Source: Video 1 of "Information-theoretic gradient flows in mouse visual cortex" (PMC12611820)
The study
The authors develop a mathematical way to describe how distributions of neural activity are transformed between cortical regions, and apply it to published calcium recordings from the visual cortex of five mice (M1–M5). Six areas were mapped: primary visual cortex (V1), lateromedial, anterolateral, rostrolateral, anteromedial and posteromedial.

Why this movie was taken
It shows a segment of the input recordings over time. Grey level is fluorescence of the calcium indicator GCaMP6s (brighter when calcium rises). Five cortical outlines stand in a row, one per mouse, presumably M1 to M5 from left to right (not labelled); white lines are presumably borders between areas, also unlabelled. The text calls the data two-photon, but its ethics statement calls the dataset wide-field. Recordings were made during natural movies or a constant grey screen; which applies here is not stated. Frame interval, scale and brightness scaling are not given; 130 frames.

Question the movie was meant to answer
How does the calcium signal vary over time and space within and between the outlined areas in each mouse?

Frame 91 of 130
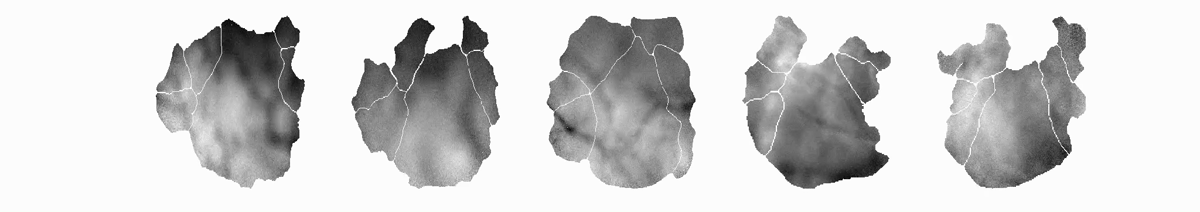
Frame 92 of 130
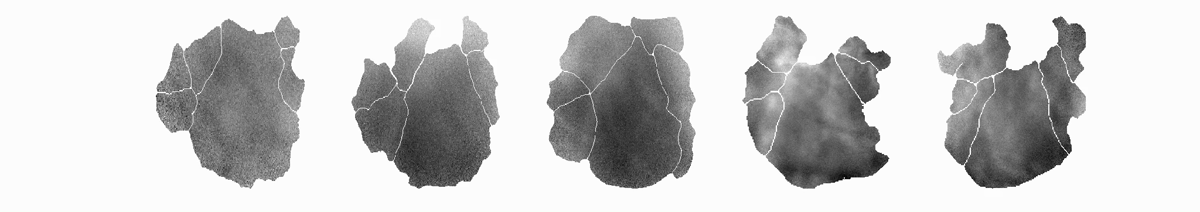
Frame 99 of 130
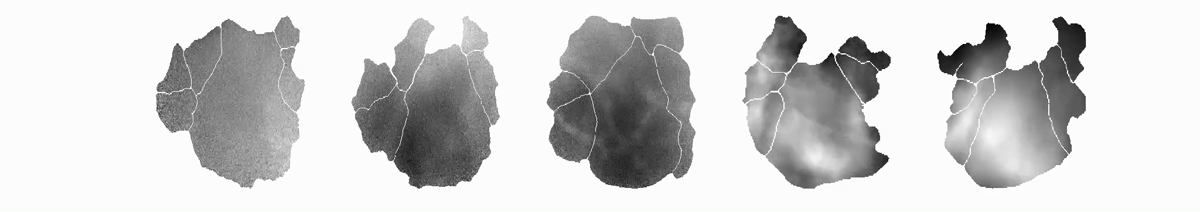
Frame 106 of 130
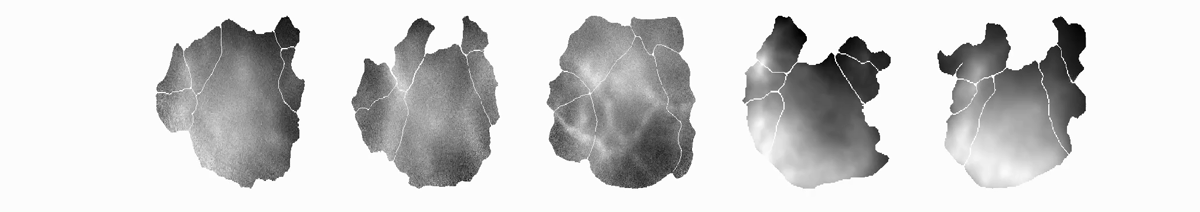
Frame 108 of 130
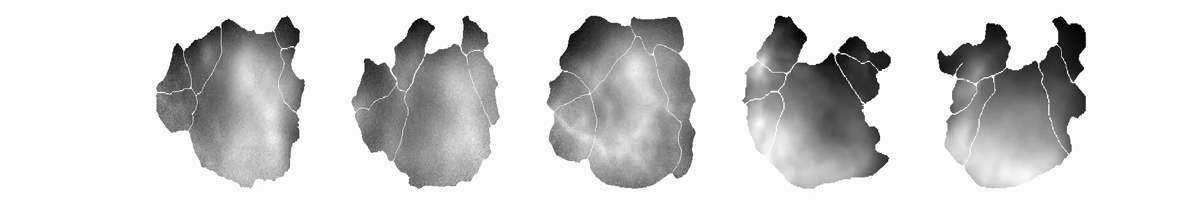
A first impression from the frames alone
Vessel-like bands brighten against tissue before the visual cortex switches on. Frames: the bands are absent at frame 92, faint by 96–99 and clear by 104, before the frame 106 onset. The same growth is seen between frames 1 and 12. A response to the coming burst cannot explain a change that precedes it. Inference: blood volume may be recovering from the previous trial, tissue signal may be drifting down through bleaching or falling calcium or flavoprotein signal, or vessels may constrict in anticipation of a regular stimulus. The absence of bands at the reset suggests each point is normalised near the trial start, so any slow drift shows up later as vessel contrast.

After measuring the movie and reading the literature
Blood-vessel pattern drifts before each visual response
In three of five mice in this calcium movie, a fixed vessel-like pattern brightens before each visual response and turns dark only 15-22 frames after it, most likely because slow blood-volume changes were left in the fluorescence.

The cause cannot be tested directly here: the movie has no reflectance or calcium-independent channel, no jittered or blank trials, and no stated frame rate or baseline rule. What follows separates what is seen from what is inferred.

Seen. In the third mouse a fixed branching pattern is nearly invisible at frame 92 and clear by 102-105, before the visual cortex lights up, and it strengthens likewise over frames 1-14. The two trial starts give the same map (r=0.94). Because display gain varies, I measured contrast against pixel grain, raw grey and the broad map; it rises on all three. The same rise occurs in the first and second mice, so 6 of 6 trial starts in 3 of 5 mice; none of 300 displaced templates matched it. The fourth and fifth mice have only about seven baseline frames and were inconclusive.

In all three mice the bands later turn dark. Zero is crossed 15-22 frames after the response begins, in 6 of 6 starts, and the steepest part of the fall comes after frame +8. A simple gap in a calcium signal should flip as quickly as the tissue, which in the third mouse jumps within two frames. Bleaching cannot reverse within a trial and start again after the seam at frame 92.

Against a purely vascular account: contrast peaks close to onset, from 4 frames before to 8 after, and in 4 of 6 starts it begins to fall at once. In the third mouse small baseline fluctuations of bands and tissue are opposed, though a shared noise ruler could produce that. A tissue contribution is therefore likely, and I put slow haemodynamics at about 70%.

Inferred. The recordings come from a one-photon wide-field set with one blue LED and two seconds of grey between stimuli, although the source paper calls them two-photon. I found no haemodynamic correction in the parts of either paper I read. Vessels recovering from an earlier stimulus would brighten against a reference taken near the segment start, then darken with the next dilation. Anticipatory constriction is not excluded but unnecessary.

The nearest opened paper, PMC11002944, already shows vessel patterns in uncorrected GCaMP6s maps and haemodynamics outlasting calcium. Only the drift in this dataset's baselines is new. None of the source figures or the supplement reports it. Whether it affects the between-area predictability was not tested.

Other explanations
1. Falling tissue calcium or GCaMP signal, with vessels as gaps in indicator (about 18% as main cause; a contribution is likely). FOR: short 2 s gap; slow indicator; immediate decline after onset in 4 of 6; M3 peak at onset; negative detrended correlations in 3 of 6. AGAINST: the area signal jumps in 1-2 frames in M3 but bands stay bright 18-21 more frames; lag-0 correlation after onset is -0.06 to 0.69, not strongly negative; the broad map does not grow with the bands during frames 93-105.

2. Anticipatory vasoconstriction (about 5%). FOR: regular gaps, as far as the Methods say. AGAINST: the change starts at the first frames of the segment and recovery suffices. Not excluded.

3. Bleaching or lamp drift (about 2%). AGAINST: sign reverses within a trial and restarts at the seam.

4. Flavoprotein drift (about 1%): no specific support.

5. Display gain, compression or motion (about 4%). Gain and grain do vary. AGAINST: three rulers agree, shifted templates fail, and the band map does not follow spatial gradients of the late map (r=-0.03 and 0.03).

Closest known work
Nearest: PMC11002944 (opened in part). Same: wide-field GCaMP6s in mouse visual cortex, vessel patterns in uncorrected maps, haemodynamics outlasting calcium. Differs: measured with reflectance after stimulation, not as a drift before onset.
PMC12119086 (opened in part): GFP shows calcium-independent, sometimes vessel-shaped changes; event-triggered.
PMC5003860 (opened in part): dilated vessels darken; GCaMP needs correction; review.
PMC7888605 (opened in part): origin of the recordings; drift not found in what I read.
PMC6493772 (not opened; seen): task-entrained haemodynamics in monkey V1.
Left as new: only that this dataset's trial baselines carry a vessel-like drift in 3 of 5 mice.

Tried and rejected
First template was contaminated by border lines; redone with borders masked. Raw grey is confounded by changing gain; checked on three rulers. My first draft said the drift continues through onset in all three mice; a check shows it clearly still rising after onset in only 2 of 6 starts (M1 and M2, trial 2), so that claim is withdrawn and the haemodynamic probability lowered. M4 and M5: slopes -0.106 and -0.172 in the first segment, 0.050 and 0.116 in the second against limits 0.074 and 0.118; uninformative because baselines are short. Frame autocorrelation makes the Spearman p values in a check too small; I rely on shifted templates. Lags are in frames because frame rate is unknown.

